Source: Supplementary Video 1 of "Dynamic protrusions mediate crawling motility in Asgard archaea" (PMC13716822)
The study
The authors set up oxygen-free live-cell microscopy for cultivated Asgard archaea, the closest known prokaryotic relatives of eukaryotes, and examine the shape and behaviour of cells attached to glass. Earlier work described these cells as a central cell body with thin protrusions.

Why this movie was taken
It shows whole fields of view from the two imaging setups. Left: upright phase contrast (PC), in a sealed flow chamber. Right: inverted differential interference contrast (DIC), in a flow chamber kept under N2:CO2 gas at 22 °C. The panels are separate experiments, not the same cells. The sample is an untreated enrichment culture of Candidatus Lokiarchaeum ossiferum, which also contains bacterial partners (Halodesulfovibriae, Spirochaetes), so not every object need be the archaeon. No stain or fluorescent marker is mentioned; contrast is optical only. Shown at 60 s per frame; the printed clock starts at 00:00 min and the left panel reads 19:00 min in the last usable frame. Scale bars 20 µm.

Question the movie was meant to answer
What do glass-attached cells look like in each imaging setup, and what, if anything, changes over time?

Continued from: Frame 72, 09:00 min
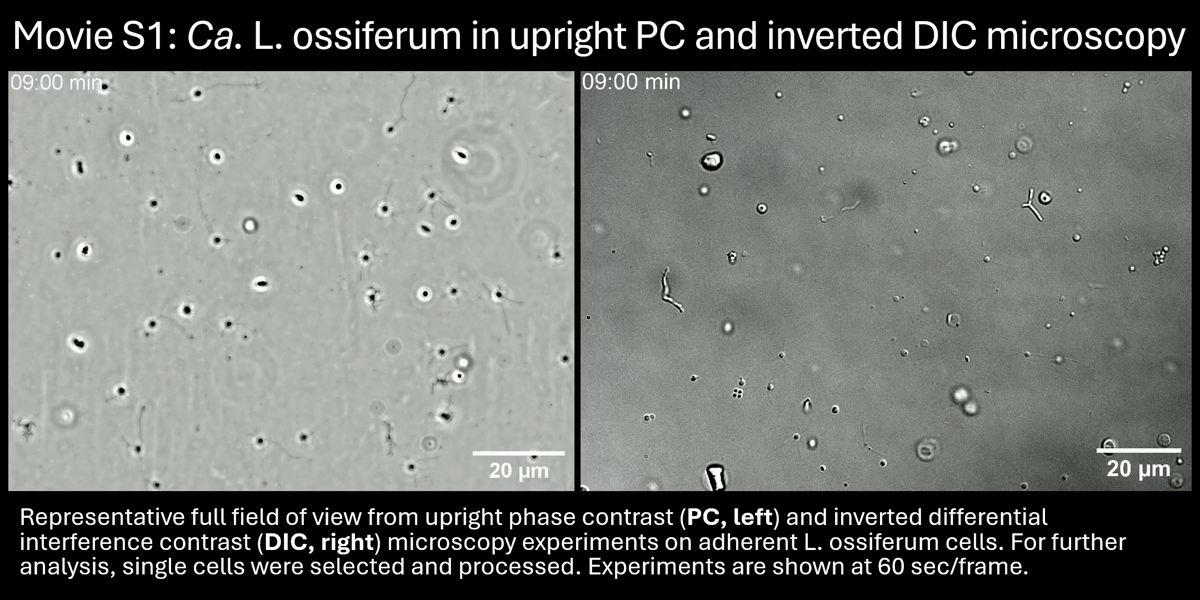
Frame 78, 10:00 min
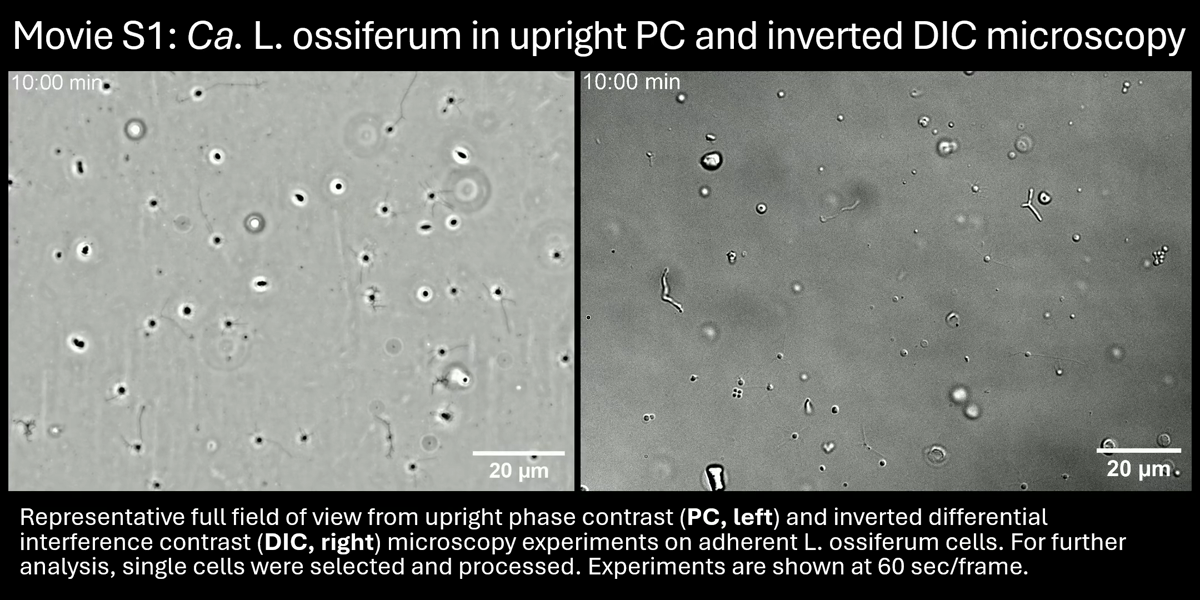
One Lokiarchaeum cell moves its body relative to its own arms. In phase contrast, the star-shaped cell at right shifts roughly 0.6 µm away from its long downward arm while a neighbour holds still. The downward arm's visible end stays put, as does the upper-left tip, so these arms are probably anchored along their length or at their ends. The downward and right-hand arms now seem to leave by a shared stalk, and the right arm is kinked and shorter. Tension in the upper arm could be dragging the body. In other membranes, tubes under tension can also merge at their bases, which would explain the stalk without new Lokiactin assembly, though overlapping arms could mimic it.

The three-armed cell keeps its lower arms and shows two arms of about 4 µm at upper left, while a drifting sphere's halo borders its right-hand side. Another sphere overlaps the round body touched by the branched cell, so pulling cannot be judged there. A haloed round cell at upper left defocuses and shifts about 2 µm, consistent with lifting off. DIC's thick kinked and branched forms remain unchanged.

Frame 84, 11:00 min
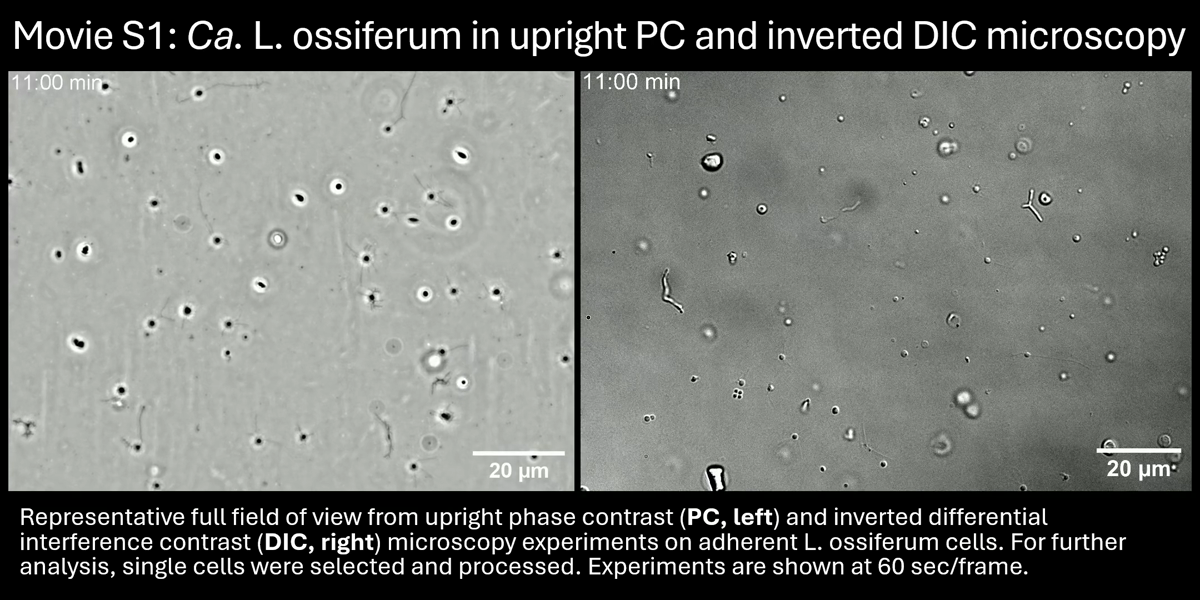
Lokiarchaeum cells keep changing individual arms, now including one that looked anchored. In phase contrast, the star-shaped cell at right keeps its body in place but no longer shows the roughly 8 µm downward arm, so that arm's hold was temporary. Lower left, a forked process keeps its vertex fixed while one branch shortens from about 8 to 3 µm and the other stays near 4 µm. Because only one branch changes, local Lokiactin disassembly or membrane retraction is plausible, though snapping or tilting out of focus is not excluded. Elsewhere arms gain: the three-armed cell's upper-left arm goes from about 4 to 6 µm, and the upper of the two neighbouring stars nearer the centre extends its own from about 4 to 5.5 µm, both on fixed bodies.

The haloed round cell at upper left is back in focus about 2 µm away, so its apparent lift-off was probably a brief excursion. Near the lower centre, a defocused sphere gives way to a small sharp body beside a fixed spot, probably one settling onto the glass. DIC's thick branched forms remain unchanged.

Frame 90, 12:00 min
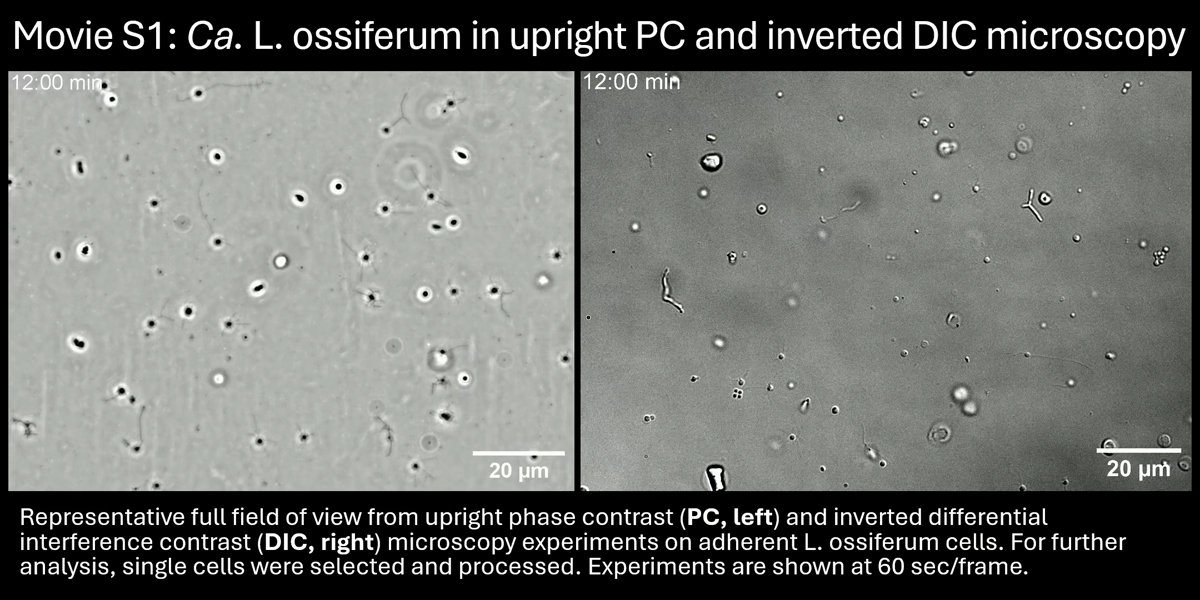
One of the longest-lasting Lokiarchaeum processes now shortens, so persistence for many minutes does not make an arm permanent. In phase contrast, the cell near the top that kept its long process through earlier frames holds its branch point fixed, but the stretch beyond drops from about 10 µm to 5–6 µm, and a side branch of roughly 2 µm becomes clearer. Local Lokiactin disassembly or membrane tension drawing in the outer segment would fit, though that part could have snapped, or let go and tilted out of focus. The three-armed cell does the reverse: its upper-left arm grows from about 6 to 8 µm. The process left of centre now reaches about 14 µm, which also argues against a general focus change.

The lower of two neighbouring star-shaped cells refolds its downward arms into a sideways fan, and the right-hand star shows a kinked lower arm again.

Below centre, the small body that had settled is gone; the faint spot there was present before it arrived, so it left no visible trace. The haloed round cell at upper left has also left its place. A two-lobed rod pivots. DIC's thick branched forms are unchanged.

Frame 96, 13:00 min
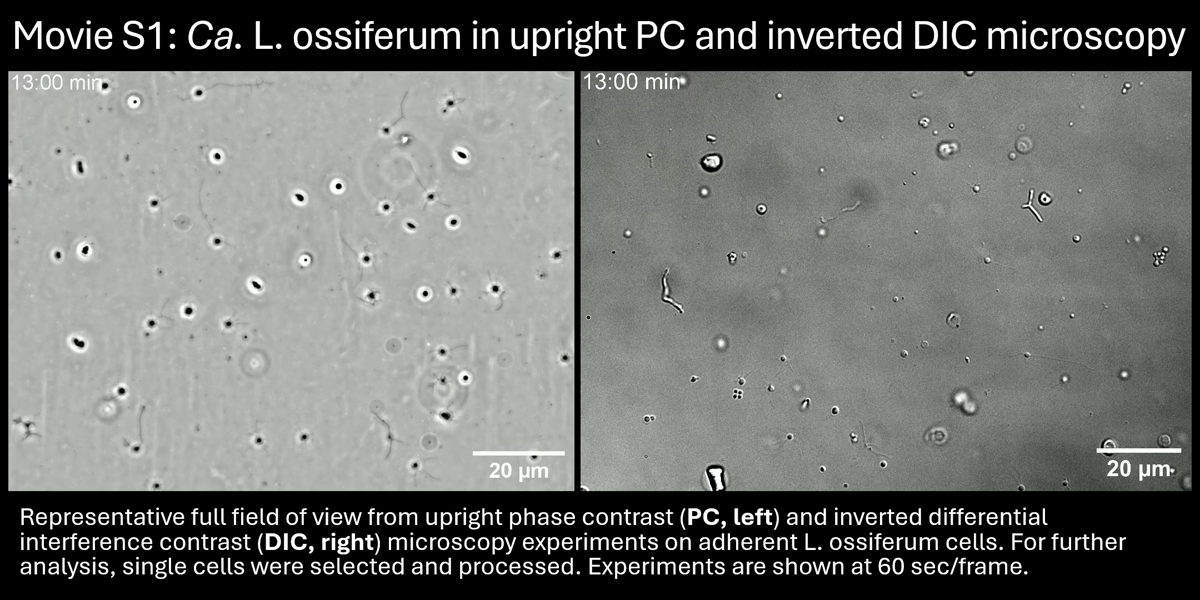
Lokiarchaeum cells keep refolding individual arms on fixed bodies, and last minute's shortening near the top holds. In phase contrast, that cell's outer segment stays at about 5 µm while its roughly 2 µm side branch is reduced to a stub. The lasting shortening makes a brief tilt out of focus less likely, though retraction and breakage remain open; the side branch may have been resorbed by local Lokiactin disassembly, or moved out of view. The three-armed cell's upper-left arm continues outward, from about 8 to 9 µm.

The lower of the two neighbouring stars collapses its sideways fan into a tighter, mostly leftward set, and the right-hand star keeps a lower arm, now curled and without its side fork. The long branched form near the bottom spreads into an array roughly 12 µm long and puts out a new sideways arm of about 4 µm. Opposite changes within one field favour cell-by-cell control over a shared focus change, but passive swinging remains possible.

The oval beside the three-armed cell moves about 5 µm, fitting a loose bacterium. In DIC, a bright body leaves a thin, branched process near the bottom, so it was probably resting on it rather than its source.

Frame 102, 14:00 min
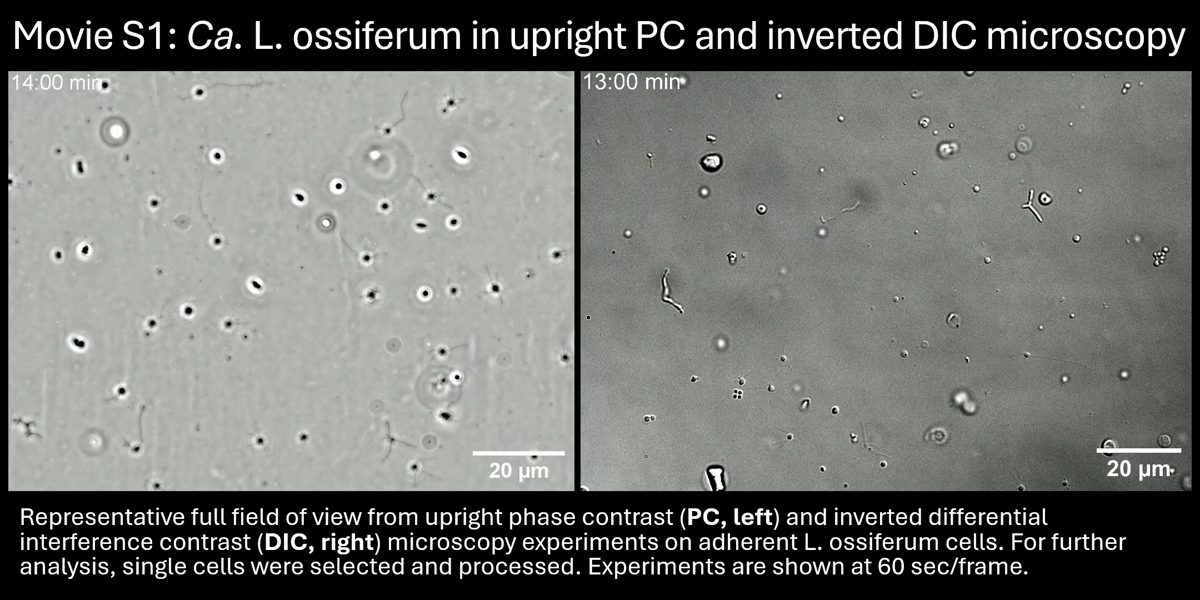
Lokiarchaeum cells are still changing arms one by one on fixed bodies. In phase contrast, the lower of the two neighbouring stars opens its mostly leftward set into short arms all around the body. A forked process on a lower-left cell loses its roughly 3 µm sideways branch while its upward branch persists. Near the top, the cell with the shortened, kinked process keeps that length but now shows an arm of about 2–3 µm on the opposite side. The three-armed cell's upper-left arm, after three minutes of growth, shortens from about 9 to 6.5 µm. The branched form near the bottom draws in its upper reach while its new sideways arm lengthens from about 4 to 5.5 µm, so gain and loss occur at once in one cell. Local Lokiactin turnover with membrane moving between arms could explain this, though free arms tilting through focus could too. Several long processes hold their course, arguing against a shared focus shift.

Two haloed round cells seem to leave the glass, as defocused spheres now lie about 7–9 µm away; this fits weak attachment. The DIC picture lags behind at 13:00, so at this instant it says nothing about stability.

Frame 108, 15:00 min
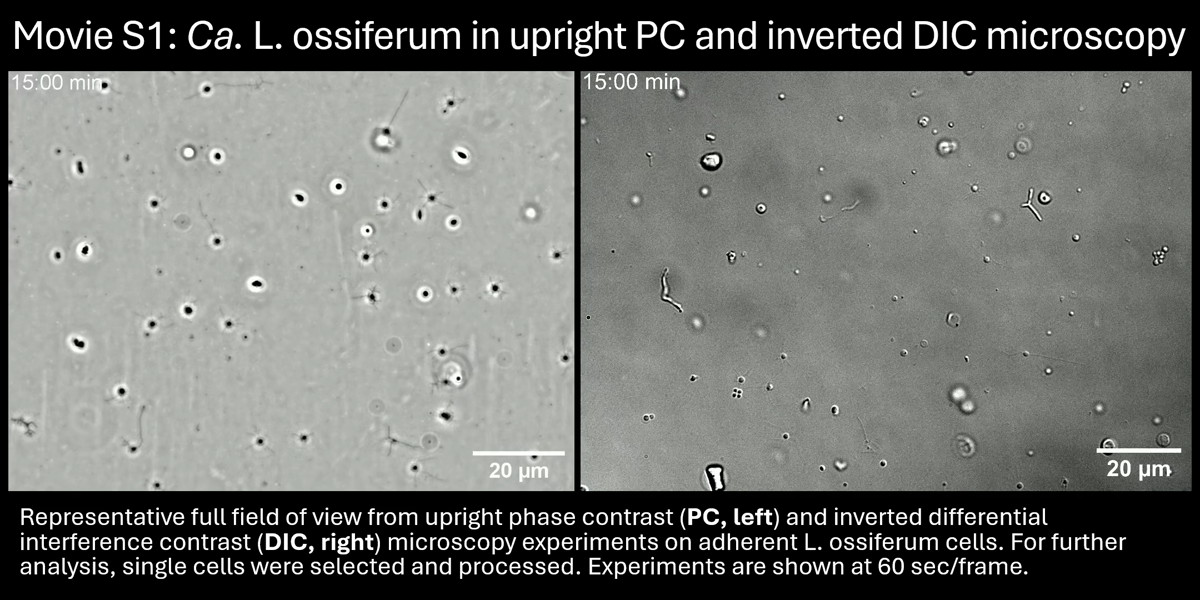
One Lokiarchaeum process is freed of its kink and looks pulled taut. In phase contrast, the cell near the top keeps its body and process tip within about 0.5 µm, while the path between them straightens and shortens from about 11 to a little over 10 µm. The side grip that had held the kink probably let go, with membrane tension or Lokiactin remodelling taking up the slack; a sphere now touching the body could have nudged it. Flow acting on a free arm would more likely have moved the tip.

At the upper edge, the cell with a branched-tipped process shifts its body about 1.7 µm toward that tip, which stays in place, as if drawn along it.

Other cells lose reach. The upper of the two neighbouring stars no longer shows its roughly 7 µm process, and the process left of centre drops from about 14 to 10 µm, while the lower star extends one about 4.5 µm sideways. The three-armed cell now has several shorter radiating arms. Retraction or outgrowth would fit, but detachment and tilting remain possible.

The oval beside the three-armed cell turns nearly 90°, probably a loose bacterium. DIC's clock now reads 15:00, and its thick branched forms remain unchanged.

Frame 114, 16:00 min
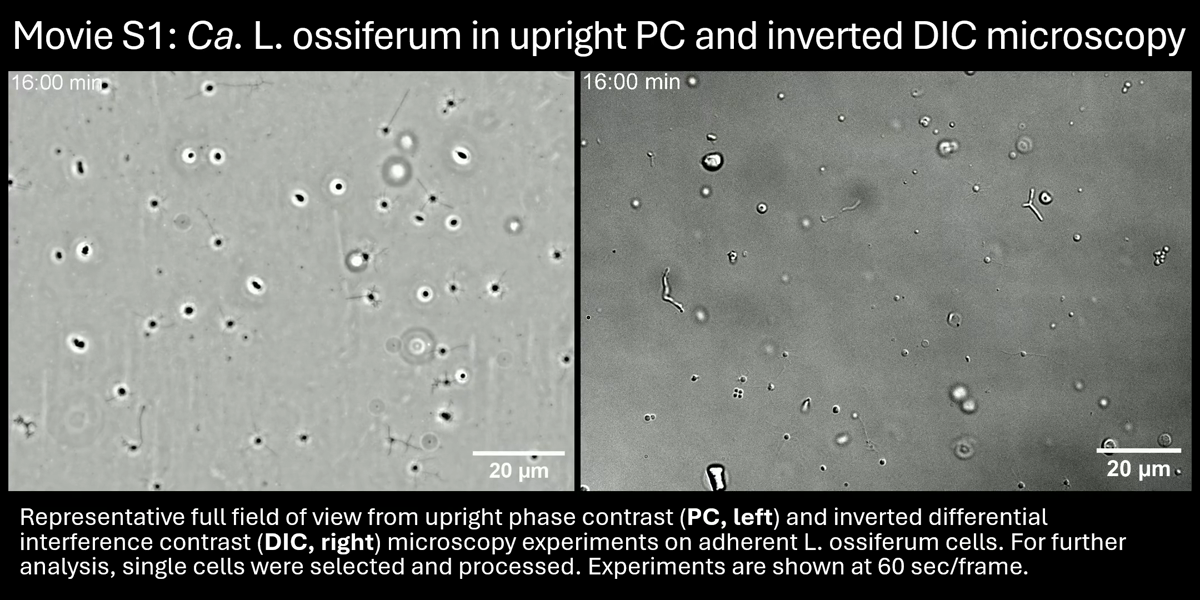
Lokiarchaeum cells keep rearranging arms around held bodies, while weakly attached neighbours come and go. In phase contrast, the upper of the two neighbouring stars stays in place as short, bent arms crowd on its upper and right sides. The haloed round cell just above it has disappeared, and a defocused sphere about 7 µm away now touches the star, probably the same cell lifted off. That contact or local flow could have pushed existing arms aside, so Lokiactin remodelling is not required here.

The lower star gives a cleaner case: its left arm reaches from about 4.5 to over 5 µm with its body still, fitting slow outgrowth, or more of the arm settling into focus. The upper-edge cell creeps about 0.6 µm further toward its process tip. The three-armed cell again shows three clear arms. The near-top process stays straight, so last minute's change was not momentary.

At upper left, a defocused sphere sharpens into a haloed cell, probably settling onto the glass. In DIC, the long straight process right of centre, at least 14 µm a minute ago, is clear for only about 5.5 µm with a faint strand beyond, through retraction, breakage or lifting. The thick branched forms remain unchanged.

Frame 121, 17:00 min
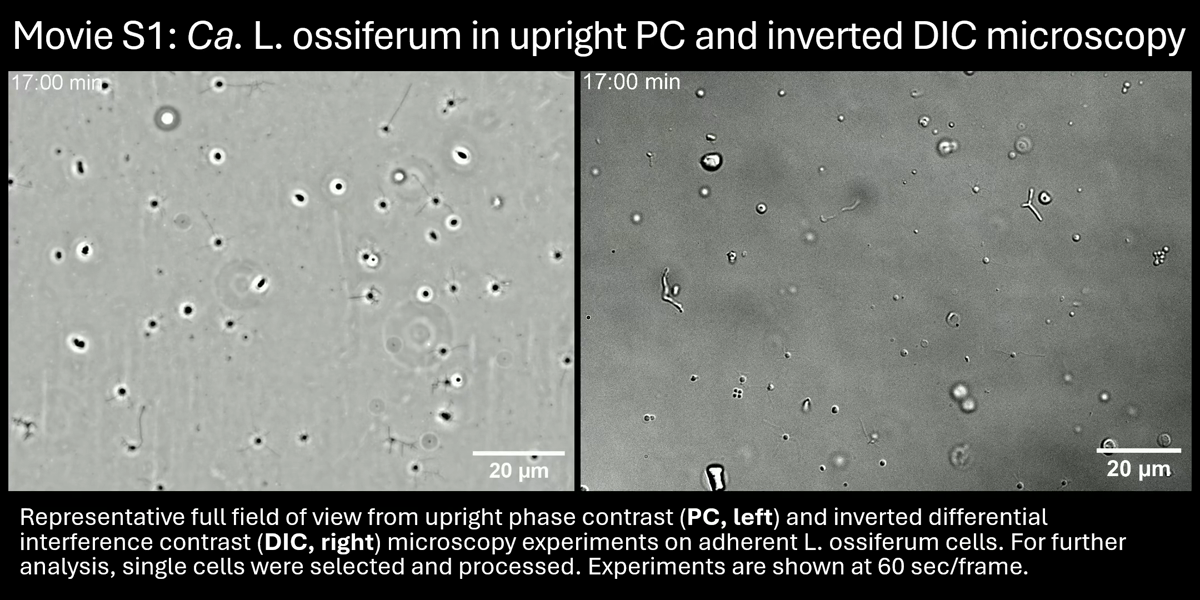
Lokiarchaeum cells now show bodies moving between arms that hold their ground, the clearest such case so far. In phase contrast, the cell at the upper edge with a long, branched-tipped process shifts about 2.3 µm further toward that tip. The tip stays nearly in place, the span shortens from about 14 to 12 µm, and the short arm on the opposite side is drawn along behind. Neighbouring bodies hold still, so field drift is excluded. Tension in an adhered process, from membrane or Lokiactin remodelling, probably hauls the body forward once the rear grip yields; flow pushing a slack cell remains possible.

The three-armed cell makes a smaller move: its body shifts about 0.8 µm while its upper-left and lower-left arms each reach about 1.5 µm further out. The lower star's left arm shortens back to about 4.5 µm.

The sphere touching the upper star is probably the haloed cell now settled on its other side. Another haloed cell at upper left apparently lifts off. In DIC, the cell right of centre whose process shortened last minute shifts about 2.5 µm toward its opposite, forked arms, as if tension there now prevailed. A round body lies near the kinked form's elbow, without visibly changing its shape.

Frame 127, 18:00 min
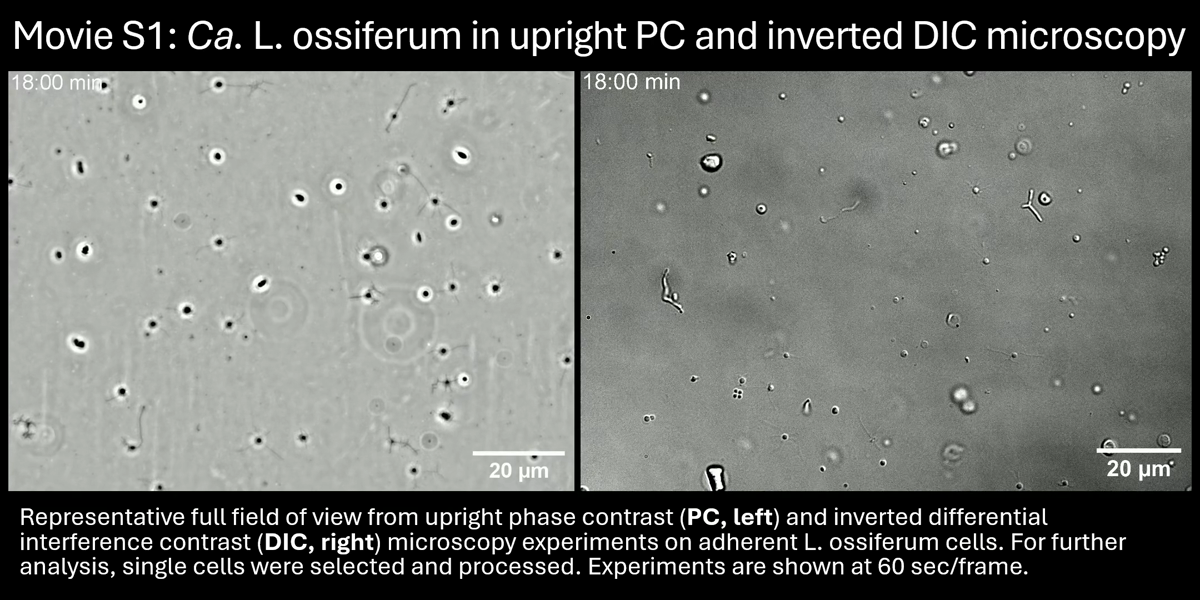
Another Lokiarchaeum cell now hauls its body along a straight process, strengthening the case for tension in attached arms. In phase contrast, the cell near the top whose process pulled taut earlier moves about 3 µm toward that process's tip. The front span shortens by about 2.5 µm, while its end adds a short bent tip, so the front may still be exploring as it pulls. A new rear arm reaches back to about where the body sat. The cell probably released its broad grip but kept one attachment there, drawing out a membrane tether. Membrane tension or Lokiactin remodelling could supply the pull at an average of 50 nm/s; flow is less likely, since the nearby upper-edge cell holds still after last minute's move.

At left of centre, another anchored cell no longer shows its process of about 8 µm, which had been shortening for three minutes; retraction is likely, with a final detachment or tilt possible. The lower star rearranges its right-hand arms.

The haloed cell beside the upper star defocuses, probably lifting off, and its star stays attached. In DIC, the body at the kinked form moves closer into the elbow, while the form is unchanged; it is probably a visitor settling there.

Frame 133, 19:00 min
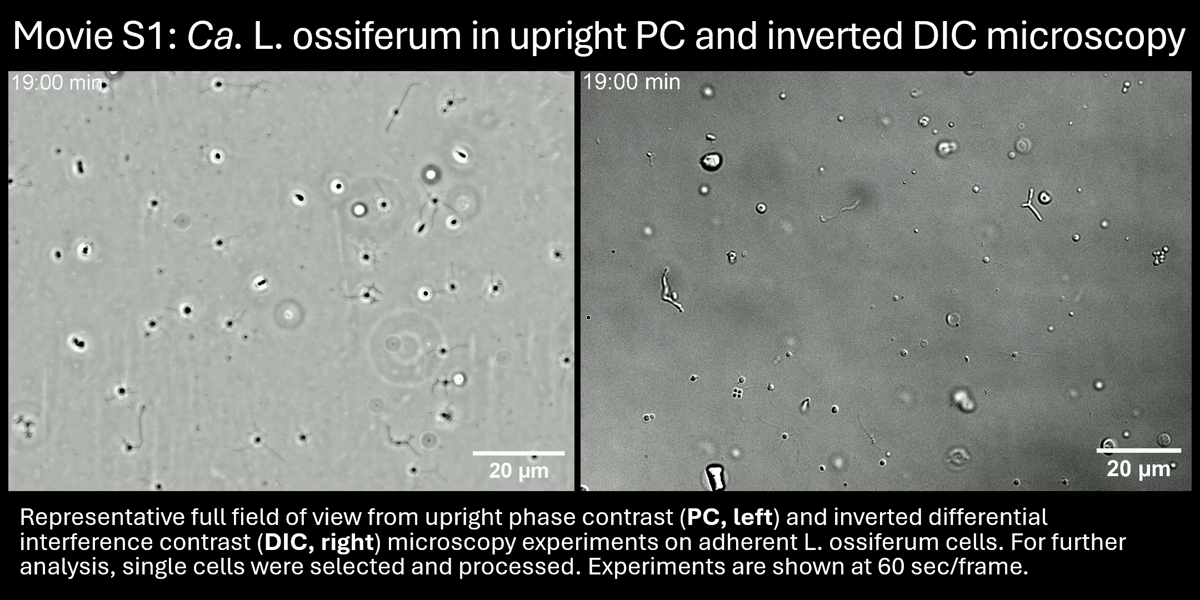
The Lokiarchaeum cell near the top keeps travelling along its straight process, but more slowly: its body advances about 1 µm, against about 3 µm in the minute before. The front bend and rear attachment both hold as the straight front span shortens and the rear arm lengthens to about 4.5 µm and straightens, while the hooked front tip grows to about 2 µm. This supports a body suspended between two anchored arms under tension, with the rear tether probably resisting the pull. Membrane tension or Lokiactin remodelling could drive it. The upper-edge cell stays put, so movement seems episodic.

The three-armed cell's upper-left arm shortens from about 9 to 5.5 µm but remains, through retraction or partial lifting, and one of two arms of about 5 µm now reaches down toward its oval neighbour. The oval turns and shifts about 2 µm closer; it has moved independently throughout, so tugging is not needed to explain this.

With its haloed neighbour gone, the upper star shows arms all round, some probably hidden earlier. Another haloed cell at upper left disappears, probably detached. In DIC, the body stays in the kinked form's elbow, and the thick branched forms remain unchanged.

